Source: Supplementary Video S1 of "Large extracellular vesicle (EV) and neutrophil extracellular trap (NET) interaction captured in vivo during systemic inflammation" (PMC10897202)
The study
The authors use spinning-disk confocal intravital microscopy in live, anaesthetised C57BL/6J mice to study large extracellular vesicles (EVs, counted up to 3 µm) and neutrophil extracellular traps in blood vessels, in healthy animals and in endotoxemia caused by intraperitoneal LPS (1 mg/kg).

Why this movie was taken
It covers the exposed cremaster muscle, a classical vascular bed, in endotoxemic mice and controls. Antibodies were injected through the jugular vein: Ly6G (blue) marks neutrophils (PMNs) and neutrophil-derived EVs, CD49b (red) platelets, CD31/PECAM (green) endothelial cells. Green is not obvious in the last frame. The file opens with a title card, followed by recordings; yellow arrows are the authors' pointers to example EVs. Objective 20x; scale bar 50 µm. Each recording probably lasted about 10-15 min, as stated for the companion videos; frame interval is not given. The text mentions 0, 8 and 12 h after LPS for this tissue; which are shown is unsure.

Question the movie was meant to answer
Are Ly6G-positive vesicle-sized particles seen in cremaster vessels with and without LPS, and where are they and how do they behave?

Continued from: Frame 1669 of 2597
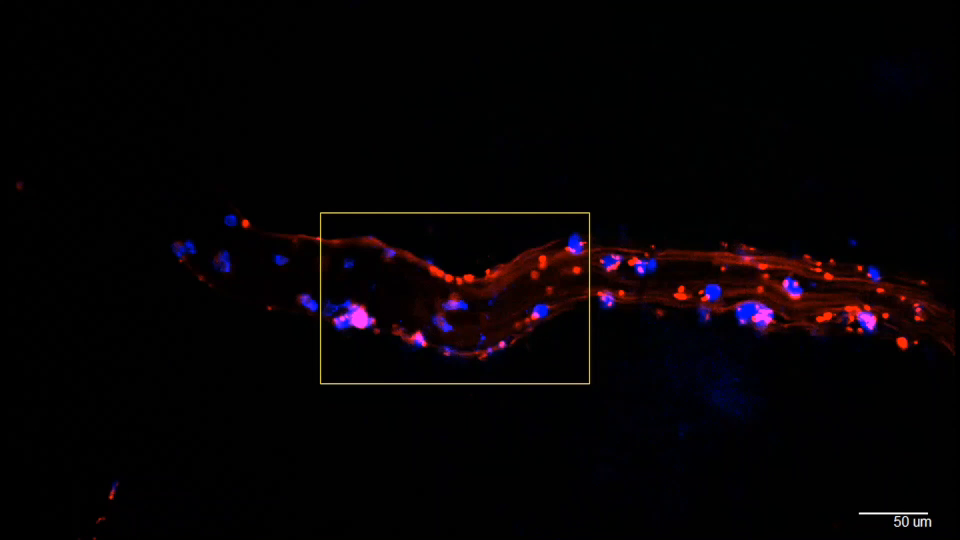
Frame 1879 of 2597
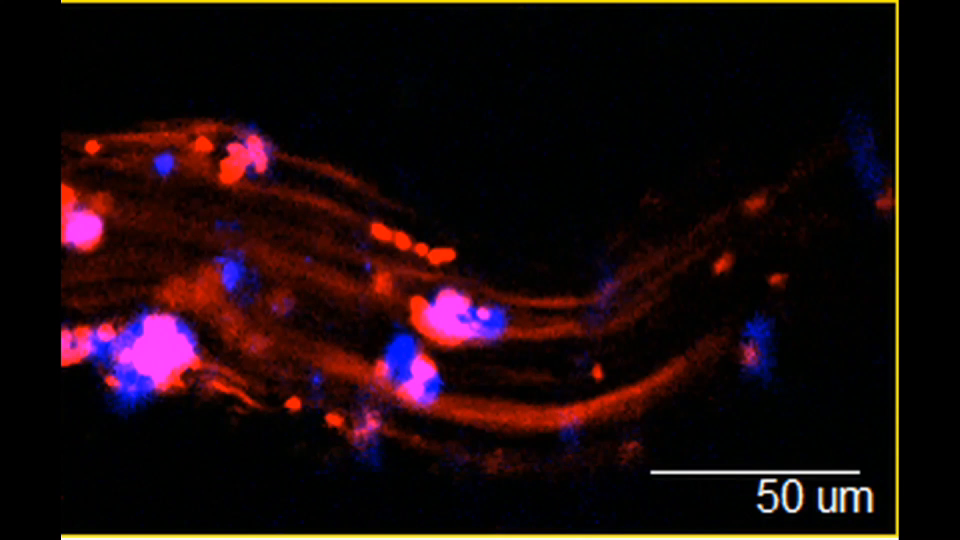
Small Ly6G particles hold on in this vessel while a larger one moves past them. The three arrowed specks, about 2–3 µm across with blur, keep their places apart from shared tissue drift for as long as each can be followed, while platelets stream by, so they are probably wall-held and good vesicle candidates. A round, CD49b-poor Ly6G object about 5 µm across is followed through nearly every frame: it starts almost still beside the bend, then travels about 65 µm along the vessel. Such slow passage fits rolling; it could be a large vesicle or the edge of a neutrophil. No shedding is seen.

Two neutrophils at the bend start with little CD49b and end with large, bright caps; a third turns CD49b-rich quickly and moves about 15 µm along the vessel with its coat. The imaged depth shifts steadily: cells beyond the bend fade, while the capped cells' own Ly6G area grows by about half. The caps are therefore partly revealed rather than newly built, although CD49b rises far more than Ly6G, so platelet capture probably contributes. The inner-bend platelet row comes and goes, and focus could explain that too. The enlarged view replays the overview, itself shown twice, so these are not successive episodes.

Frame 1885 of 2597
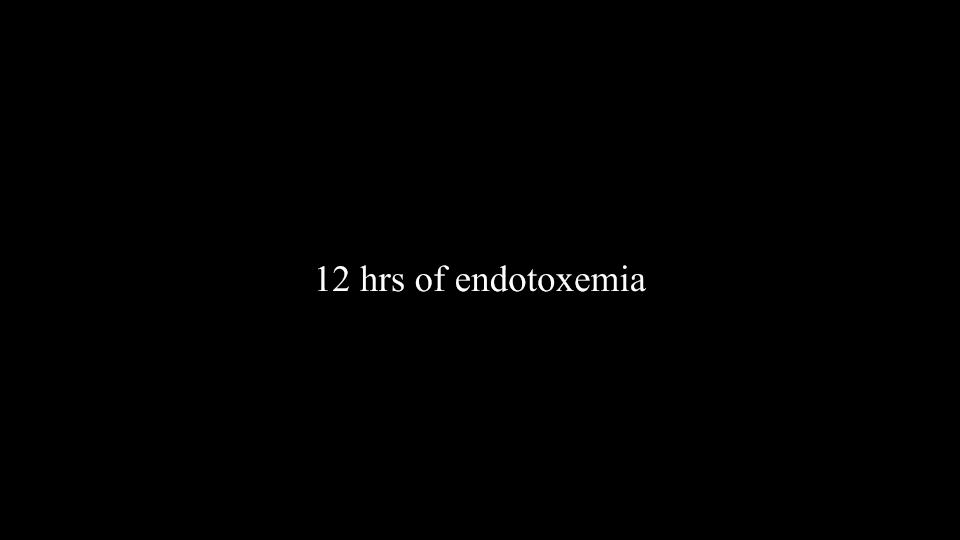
The system is about to be shown four hours further into endotoxemia: this card announces 12 h, and no vessel is visible yet, so nothing can be said about its state. The card does help date what came before. If each label covers the recordings that follow it, the plugged loop and the wide curved vessel both probably belong to 8 h, as the branched venules do. One stage of endotoxemia then includes a dense neutrophil-platelet mass in one vessel and scattered platelet-capped neutrophils in open ones, so local flow, vessel type and endothelial activation probably matter as well as time.

In other work, the early cytokine surge after LPS has largely subsided by 12 h, while endothelial ICAM-1 can remain raised, so adhesion could persist or wane. The test now is whether Ly6G specks are more numerous or still wall-bound, although a different field cannot show the fate of the particles seen earlier.

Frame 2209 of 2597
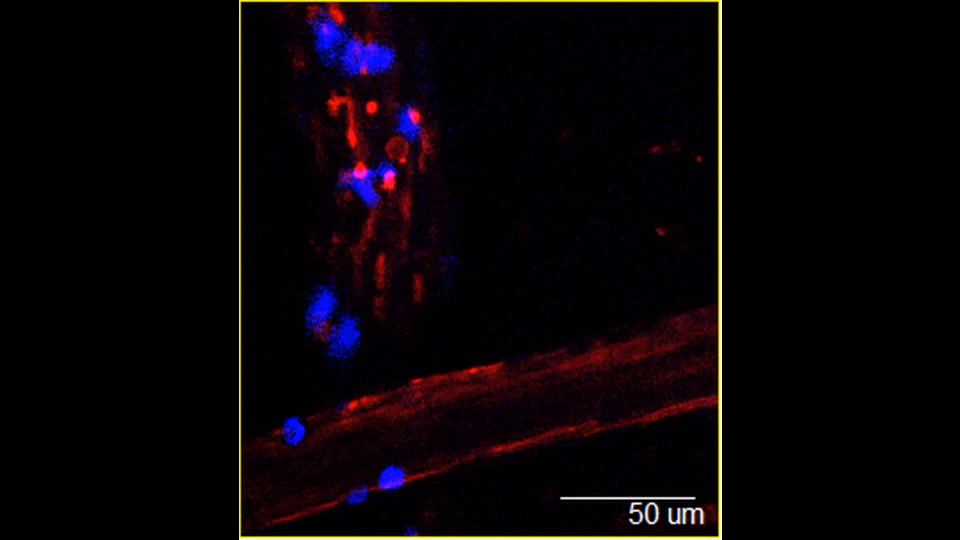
At 12 h, neutrophils still adhere and still carry platelets, but unevenly between neighbouring vessels. In the branched, probably venular vessel, one wall neutrophil keeps its place and usually a CD49b spot, while a central group changes outline and its platelet caps vary. Platelets here form distinct short dashes, suggesting slower movement than the smooth CD49b haze of the crossing vessel (about 30 µm wide), which may be arteriolar.

On that vessel's walls, one neutrophil stays put, while several others line its lower side and shift along it. The enlarged view returns to the start of this recording and shows one case: a round neutrophil slides about 25 µm along the lower wall, passing a neutrophil that holds, as rolling cells do. A row of CD49b spots in a narrow neighbouring vessel persists almost without Ly6G, as slowed or trapped platelets would.

A CD49b-outlined, Ly6G-negative object about 8 µm across lingers beside a neutrophil, probably an NK cell or other leukocyte. The isolated Ly6G objects are mostly cell-sized; no vesicle or shedding is convincing.

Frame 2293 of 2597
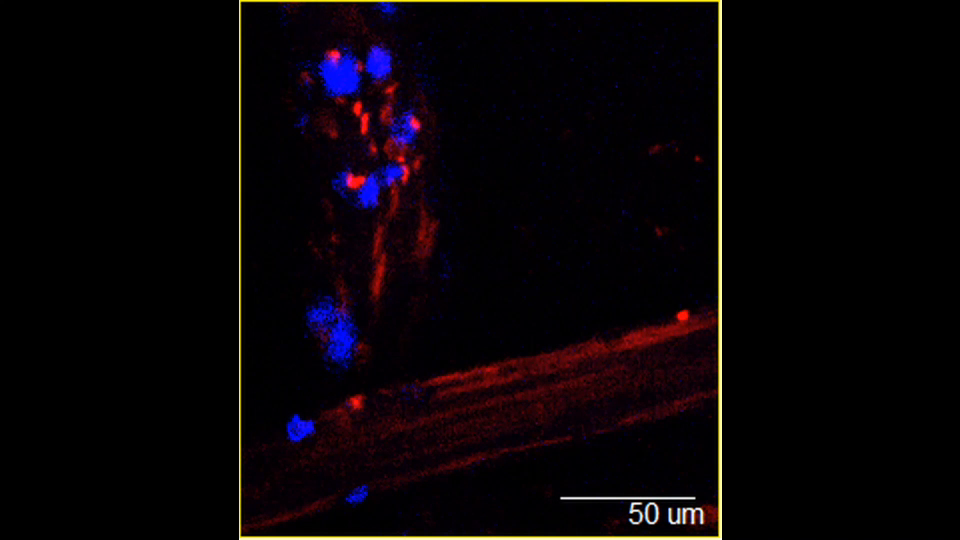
At 12 h, neutrophils in the crossing vessel move by rolling, pausing and releasing. The round cell on the lower wall jumps about 35 µm along it, holds for a while with only a few µm of creep, jumps another 40 µm and then leaves the enlarged view. A fainter Ly6G object of about 5–8 µm follows in the same direction for roughly 45 µm, if it is one object, probably a rolling neutrophil slightly out of focus rather than a vesicle. The upper-wall neutrophil stays within about 3 µm but turns from round to lobed, as a firmly adherent cell would. Such traffic makes my arteriolar guess less secure, though inflamed arterioles can also capture leukocytes.

In the branched vessel, a neutrophil shifts about 12 µm toward the central group, consistent with crawling. The group holds while its CD49b caps rearrange: one platelet-sized spot seems to leave it and creep roughly 15 µm away before being lost among the dashes, suggesting reversible platelet binding. One faint Ly6G speck of about 3–4 µm near the wall appears too late to judge; no shedding is visible.

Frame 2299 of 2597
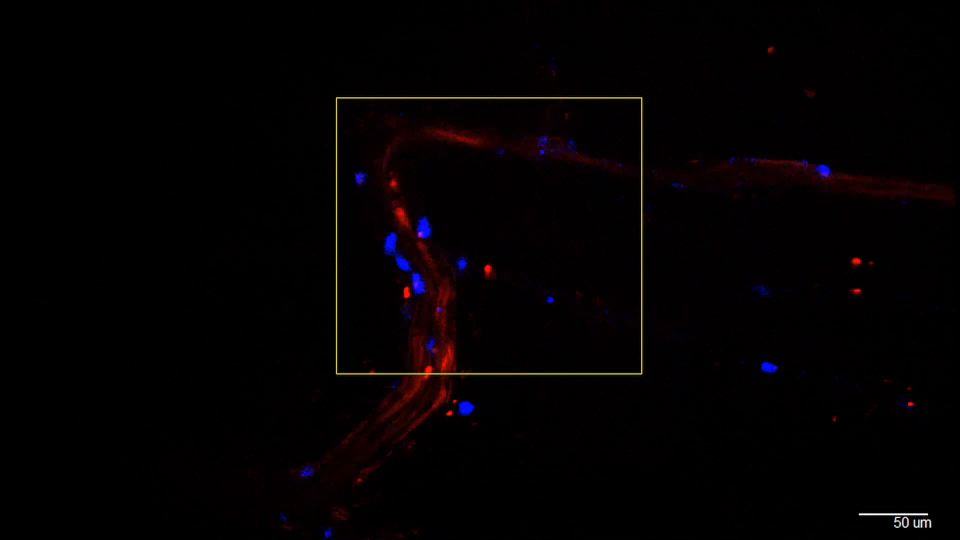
Neutrophils hold firmly where this new vessel, probably also at 12 h, turns and widens, while platelets keep passing them. A chain of three Ly6G-positive cells on one wall and a fourth opposite keep their places, consistent with integrin-mediated arrest, though a few frames cannot exclude slow crawling. They gather where a faint side branch seems to join, and disturbed shear there may favour capture.

CD49b is far less stable. A bright strip along the wider segment disappears, beads in the narrower limb rearrange, and haze becomes continuous around the bend, fitting platelets moving through an open channel. A Ly6G object in the wide lumen stays but loses most of its CD49b cap, suggesting a reversible contact or a platelet merely passing over it.

A compact Ly6G object about 4–5 µm across stays near the side branch's course, and small specks persist on the narrow limb's wall. These are wall-held vesicle candidates, but thin sections of neutrophils remain possible. A 3–4 µm speck newly visible in the lumen cannot yet be tracked.

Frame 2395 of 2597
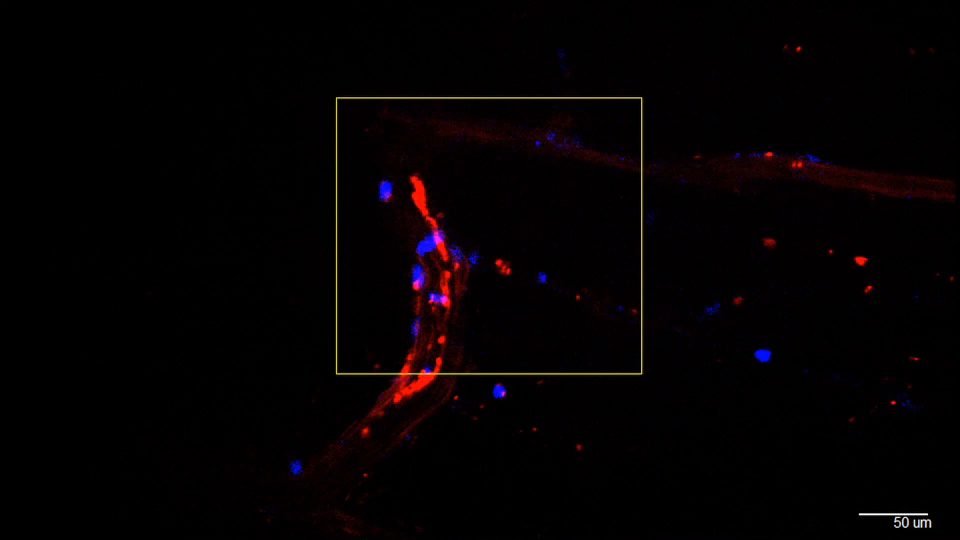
Platelets repeatedly build and lose a string-like aggregate here, as unstable thrombi do under flow. A beaded CD49b strand appears from the narrower limb past the neutrophils into the wide segment, thickens downstream, then is gone; a clump returns near the original upper end and a new strand of about 150 µm follows. The neutrophils stay sharp while the strand is absent, so it probably embolized, although a small focal shift could hide it. CD49b streaks persist beside it, suggesting that the lumen remains open.

The neutrophil chain also breaks up, so my "hold firmly" was too strong: the cells compact, then the uppermost reaches the opposite neutrophil and another, now CD49b-bearing, lies farther into the projected lumen. Crawling, perhaps helped by platelet drag, could explain this. Another neutrophil moves steadily away from the lower bend, probably through tissue.

The compact Ly6G object by the side branch holds, but the lumen speck was transient; no shedding is visible.

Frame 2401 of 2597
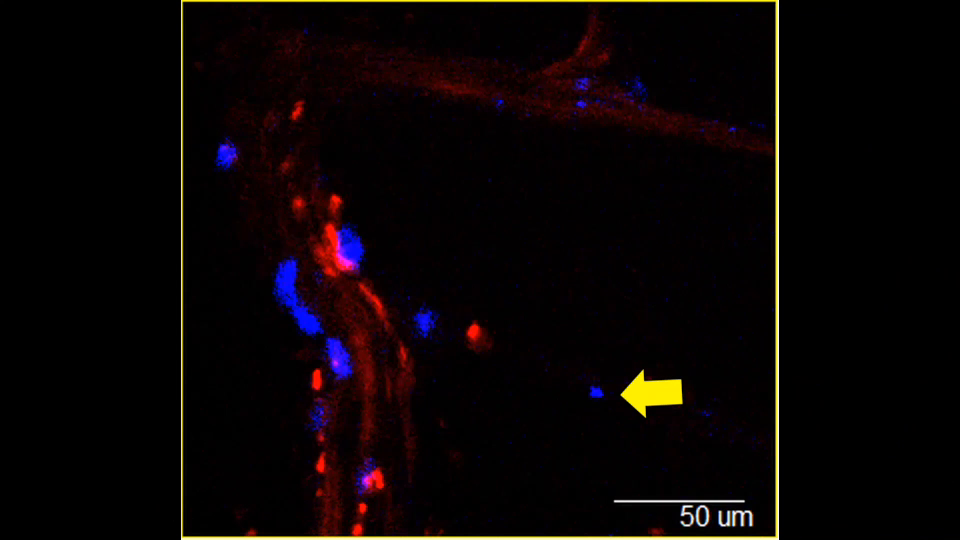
The neutrophils have not regrouped: this enlarged view probably replays an earlier state of the same field, because the chain of three on one wall is whole again and the long platelet strand is absent. The neutrophil opposite carries a CD49b cluster nearly 30 µm long on its lumen side, too large for one platelet. An adherent neutrophil could therefore help seed the strand seen later, perhaps through P-selectin–PSGL-1 and Mac-1–GPIb contacts, although separate CD49b beads along the other wall suggest that platelets also hold on without neutrophils. Smooth CD49b streaks between them fit platelets still flowing.

The authors' arrow marks the compact Ly6G object along the faint side branch. It carries no CD49b, so no platelet contact is visible. At about 4–5 µm it exceeds their 3 µm limit, though blur may enlarge it, and a thin section of a neutrophil remains possible. Ly6G specks of about 2–3 µm along the upper vessel fit the size better, but this view cannot show whether they adhere.

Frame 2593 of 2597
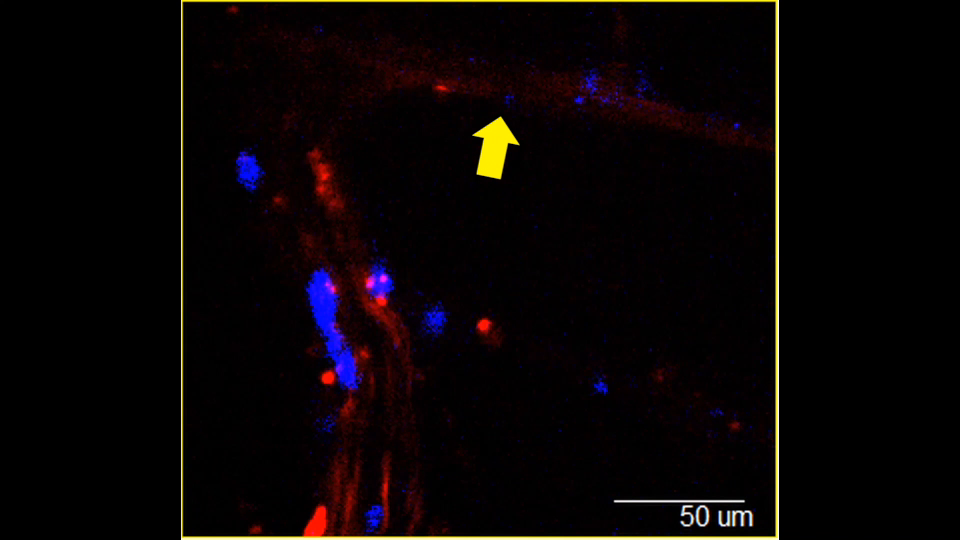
This slowed replay follows the first platelet string already described: platelets build it past adherent neutrophils and then lose most of it. CD49b beads line up in the narrow limb, a second strand grows from beside the lowest chain neutrophil, and the two briefly join. The string then breaks into beads at the bend while its downstream part thickens, and by the end only a clump remains there, as flow-driven embolization would produce. I gave the opposite neutrophil too much weight as a seed: it soon loses most of its CD49b cluster while strands persist above and below, and ends with a few platelet-sized spots.

The chain compacts as its upper cells move toward the lowest, consistent with crawling. The opposite neutrophil also shifts roughly 15 µm along its wall.

The newly arrowed Ly6G specks in the upper vessel, about 2–3 µm, shift by only a few µm, which answers my uncertainty: they are probably wall-held. The compact object by the side branch also stays. These are the best vesicle candidates at 12 h, but no shedding is seen, so their origin remains unproven.

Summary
In cremaster vessels, neutrophils attach to endothelium, platelets bind both neutrophils and wall, and flow keeps testing these contacts. In other work, selectins, integrins and platelet P-selectin do this; none is labelled here. In the 0 h control (about 331–791, if the label covers both fields), neutrophils already line one vessel, perhaps because surgery activates it, and a few touch platelets. At 8 h (about 916–1881), neutrophils roll past others that hold, platelets attach to adherent neutrophils, some cells creep with their platelet coats, and one vessel limb holds a dense neutrophil-platelet mass beside a probably open limb (1361–1663). At 12 h (2006–2596), neutrophils still adhere, roll in jumps and crawl, while platelet strings form and break up. In the LPS recordings the enlarged views replay the start of each overview more slowly, so their events should be counted once. Fields differ and real time is unknown, so this is not one vessel's time course.

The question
The movie answers it mostly for LPS. Vesicle-sized Ly6G particles lie mostly along walls or near adherent neutrophils. Most that can be followed hold position while platelets pass: 8 h specks by the junctions and in the wide vessel (916–1356), arrowed 8 h specks at the bend (1741–1881) and arrowed 12 h specks in the upper vessel (2401–2596). Two larger 8 h objects, about 5 µm, move slowly: one slides 20–30 µm along a wall and nearly stops (971–1046, replayed before 1356), one travels about 65 µm (1771–1881). These fit rolling vesicles but could be edges of neutrophils. Without LPS, I saw specks of about 2 µm beside a wall neutrophil and a 3–6 µm Ly6G body joined to a platelet-like spot (441–456); the authors place no arrows there, so presence is weakly supported. Frequencies cannot be compared. Tails, tethers or thin cell sections remain possible, and no shedding was caught.

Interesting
1. A neutrophil-platelet mass fills much of one limb while its neighbour probably stays perfused (1361–1663). Local shear or endothelial activation may decide where plugs form. I am confident of the mass, unsure of occlusion. Test with a plasma tracer, red-cell velocity, and fibrin and extracellular DNA labels.

2. Platelet caps behave differently on neighbouring neutrophils (1051–1356): one grows, with setbacks, on the probable downstream side, while another rises and falls. Sheltered flow or polarised receptors could explain this. Confidence is moderate for growth, low for polarity; at the bend (1741–1881) shifting focus reveals part of the caps. Test with volumetric imaging, flow measurement, and blocking P-selectin, PSGL-1 or Mac-1.

3. Small Ly6G fragments stay where a platelet-bearing junction neutrophil disappears (1011–1046), at the site of its tail, while neighbours remain sharp. In other work, broken tethers leave pieces of neutrophil behind (PMC8230032), and platelet GPIbα induces neutrophil vesicles (PMC5116072), so detachment under flow could supply wall-held particles. Confidence is moderate that membrane remained, low for the mechanism. Test with fast volumetric imaging, a second membrane label, a cytosolic neutrophil reporter, annexin V and GPIb blockade.

